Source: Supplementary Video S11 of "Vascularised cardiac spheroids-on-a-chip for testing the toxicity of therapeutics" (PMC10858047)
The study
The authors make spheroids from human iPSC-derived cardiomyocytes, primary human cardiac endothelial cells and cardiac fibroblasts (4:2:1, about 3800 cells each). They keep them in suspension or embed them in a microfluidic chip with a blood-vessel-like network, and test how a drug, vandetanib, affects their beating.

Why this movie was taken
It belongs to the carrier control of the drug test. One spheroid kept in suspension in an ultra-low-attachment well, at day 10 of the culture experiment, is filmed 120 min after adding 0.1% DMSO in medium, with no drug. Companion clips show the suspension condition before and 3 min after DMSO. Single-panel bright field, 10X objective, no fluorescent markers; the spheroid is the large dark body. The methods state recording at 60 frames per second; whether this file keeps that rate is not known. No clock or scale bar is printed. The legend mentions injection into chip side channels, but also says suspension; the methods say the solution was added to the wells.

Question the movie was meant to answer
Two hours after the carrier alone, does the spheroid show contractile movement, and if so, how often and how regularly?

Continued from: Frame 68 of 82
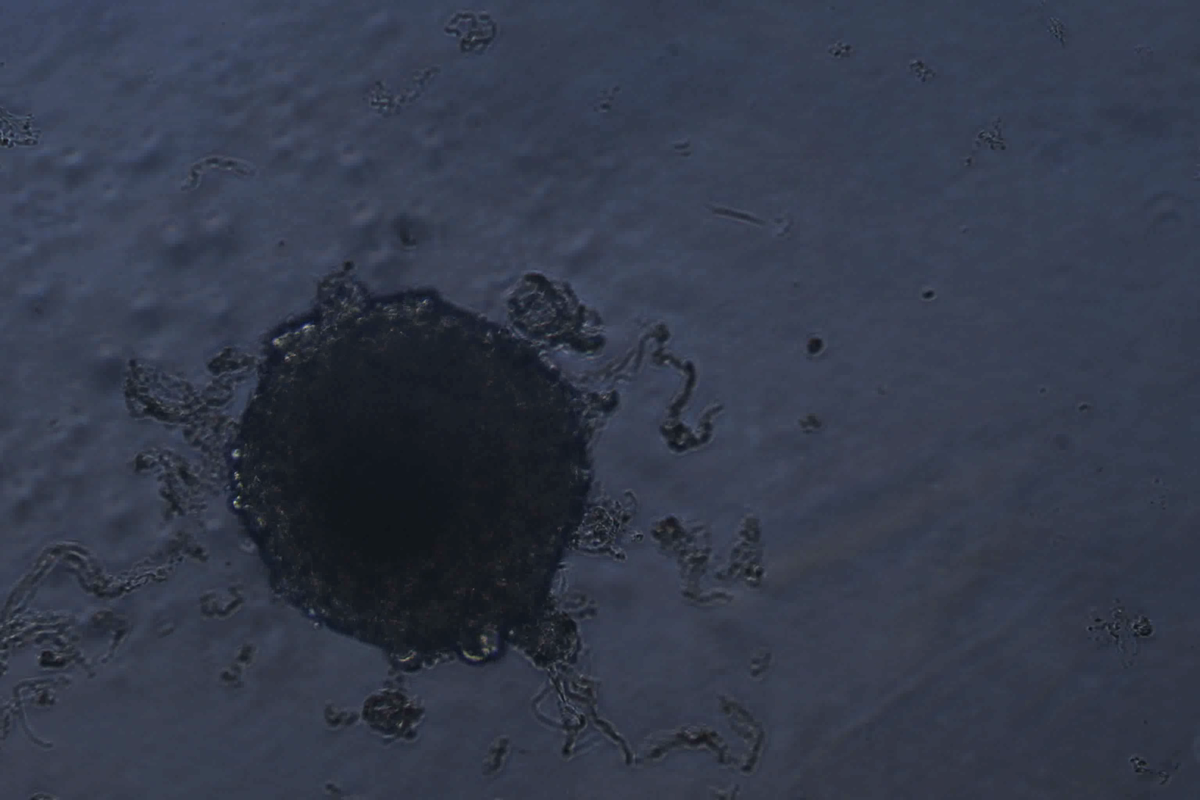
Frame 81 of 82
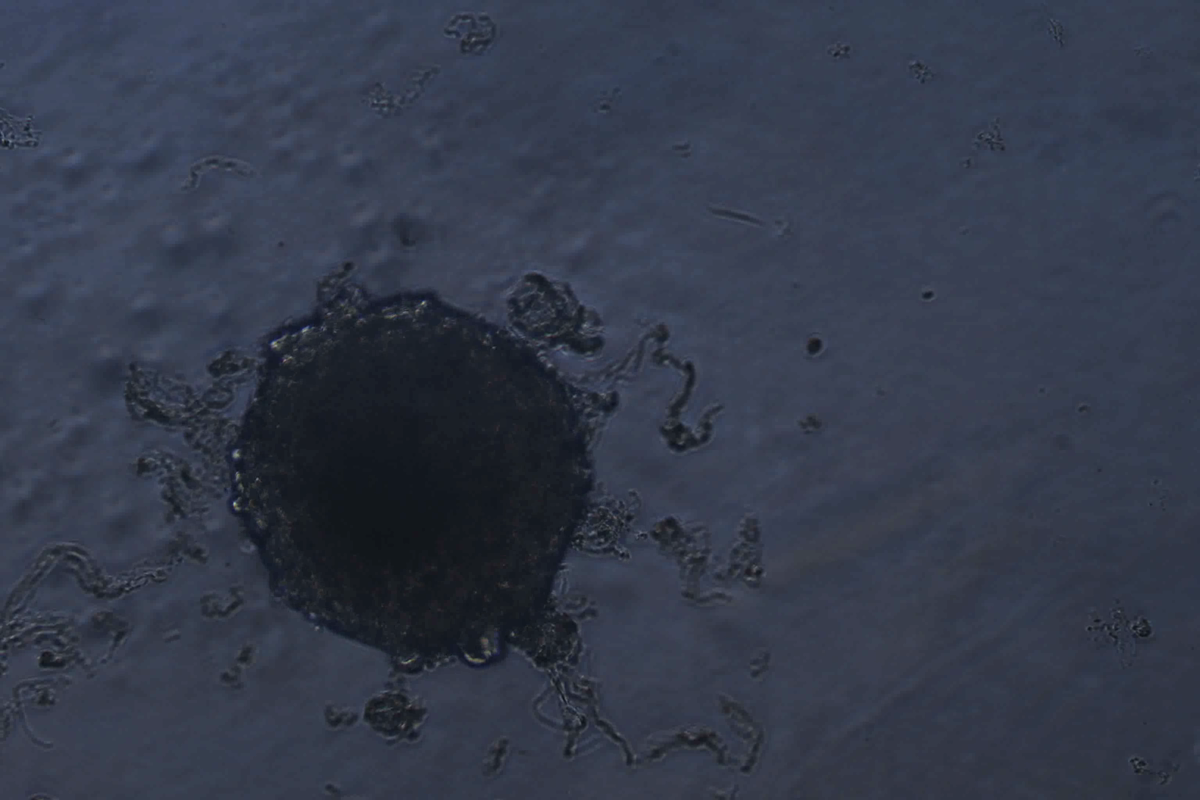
The cardiomyocytes contract once more, at frames 74 to 75, and relax through 76 to 77, eight frames after the previous beat began. The spheroid then rests to frame 81. This is the tenth beat of the clip; their onsets are seven or eight frames apart, on average about 7.7, with none skipped. Such spacing is what a perfectly even rhythm would give when sampled this coarsely. Spontaneous contractility is therefore present and regular two hours after DMSO, although the rate in beats per minute needs the true frame rate.

The creep has almost stopped: the upper margin, the rounded cell or bleb at the lower end and the clumps on the left flank end only slightly farther along, while distant debris nearly holds still. The beats continue at full depth as the creep fades, so the creep does not simply follow from beating; settling or dying flow fits better. The restored width and intact margin argue against contracture or break-up. Whether the beat is weaker or faster than before DMSO needs the earlier clips.

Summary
Cardiomyocytes, endothelial cells and fibroblasts form one compact microtissue that does two things at once. First, it beats. Ten times in the clip both flanks pull inward together and recoil within one to four frames, while the debris around them shows no such pulse. Cardiomyocytes in such tissue normally depolarise spontaneously, share excitation through gap junctions, shorten as calcium rises and relax as it is removed. Each beat is shallow: the outline shrinks by about 0.4% on average and the flanks move locally by about 1% of the diameter. It is also uneven, with the left-rim cells sliding down the margin and the opposite flank drawn in, while the upper margin hardly narrows. The pattern repeats from beat to beat. Second, the spheroid slides and turns slowly as a body, by about 8% of its diameter and 4 to 5 degrees, slowing late. Its resting size, margin and cohesion persist, so no contracture or break-up is visible.

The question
Yes, the spheroid contracts two hours after the carrier alone, and regularly. Contractions begin near frames 5, 12, 20, 28, 35, 43, 51, 58, 66 and 74. The intervals are all seven or eight frames, 7.7 on average, with no skipped or extra beat. This is as even as the sampling can show; variation under about 10% would be missed, because about one frame in four repeats the previous one. The rate per minute cannot be given. At 60 frames per second it would be nearly eight beats per second, whereas other iPSC-cardiomyocyte spheroids beat at 0.33 to 1.26 per second (PMC12900431), so the file probably has far fewer frames per second. DMSO has not stopped beating or made it visibly irregular.

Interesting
First, the companion clips of the suspension condition beat about every 10 frames before DMSO and every 12 to 13 frames three minutes after it. If all three share a frame rate, as their matching pattern of repeated frames suggests, this spheroid beats about 30% faster than before the carrier. Temperature, medium change or a different spheroid could explain that as well as DMSO. I am confident of the frame intervals, not of the cause. Timed recordings of the same spheroid with an untreated control at fixed temperature would decide.

Second, the slow slide and turn advance as fast between beats as across them, and fade while beating keeps its depth. Settling in the well or flow after handling is therefore likelier than contractile pushing. Filming longer with tracer beads, with and without a myosin inhibitor such as blebbistatin, would test this.

Third, several peripheral clumps and trailing strands travel with the tissue, and one flank clump is tugged inward at each beat, while a small piece beside the lower clump stays behind and a gap opens by frame 53. Matrix or cell adhesions probably tether the moving clumps. I am fairly sure of the differential motion. Staining for fibronectin, collagen, DNA and viability would identify the material.

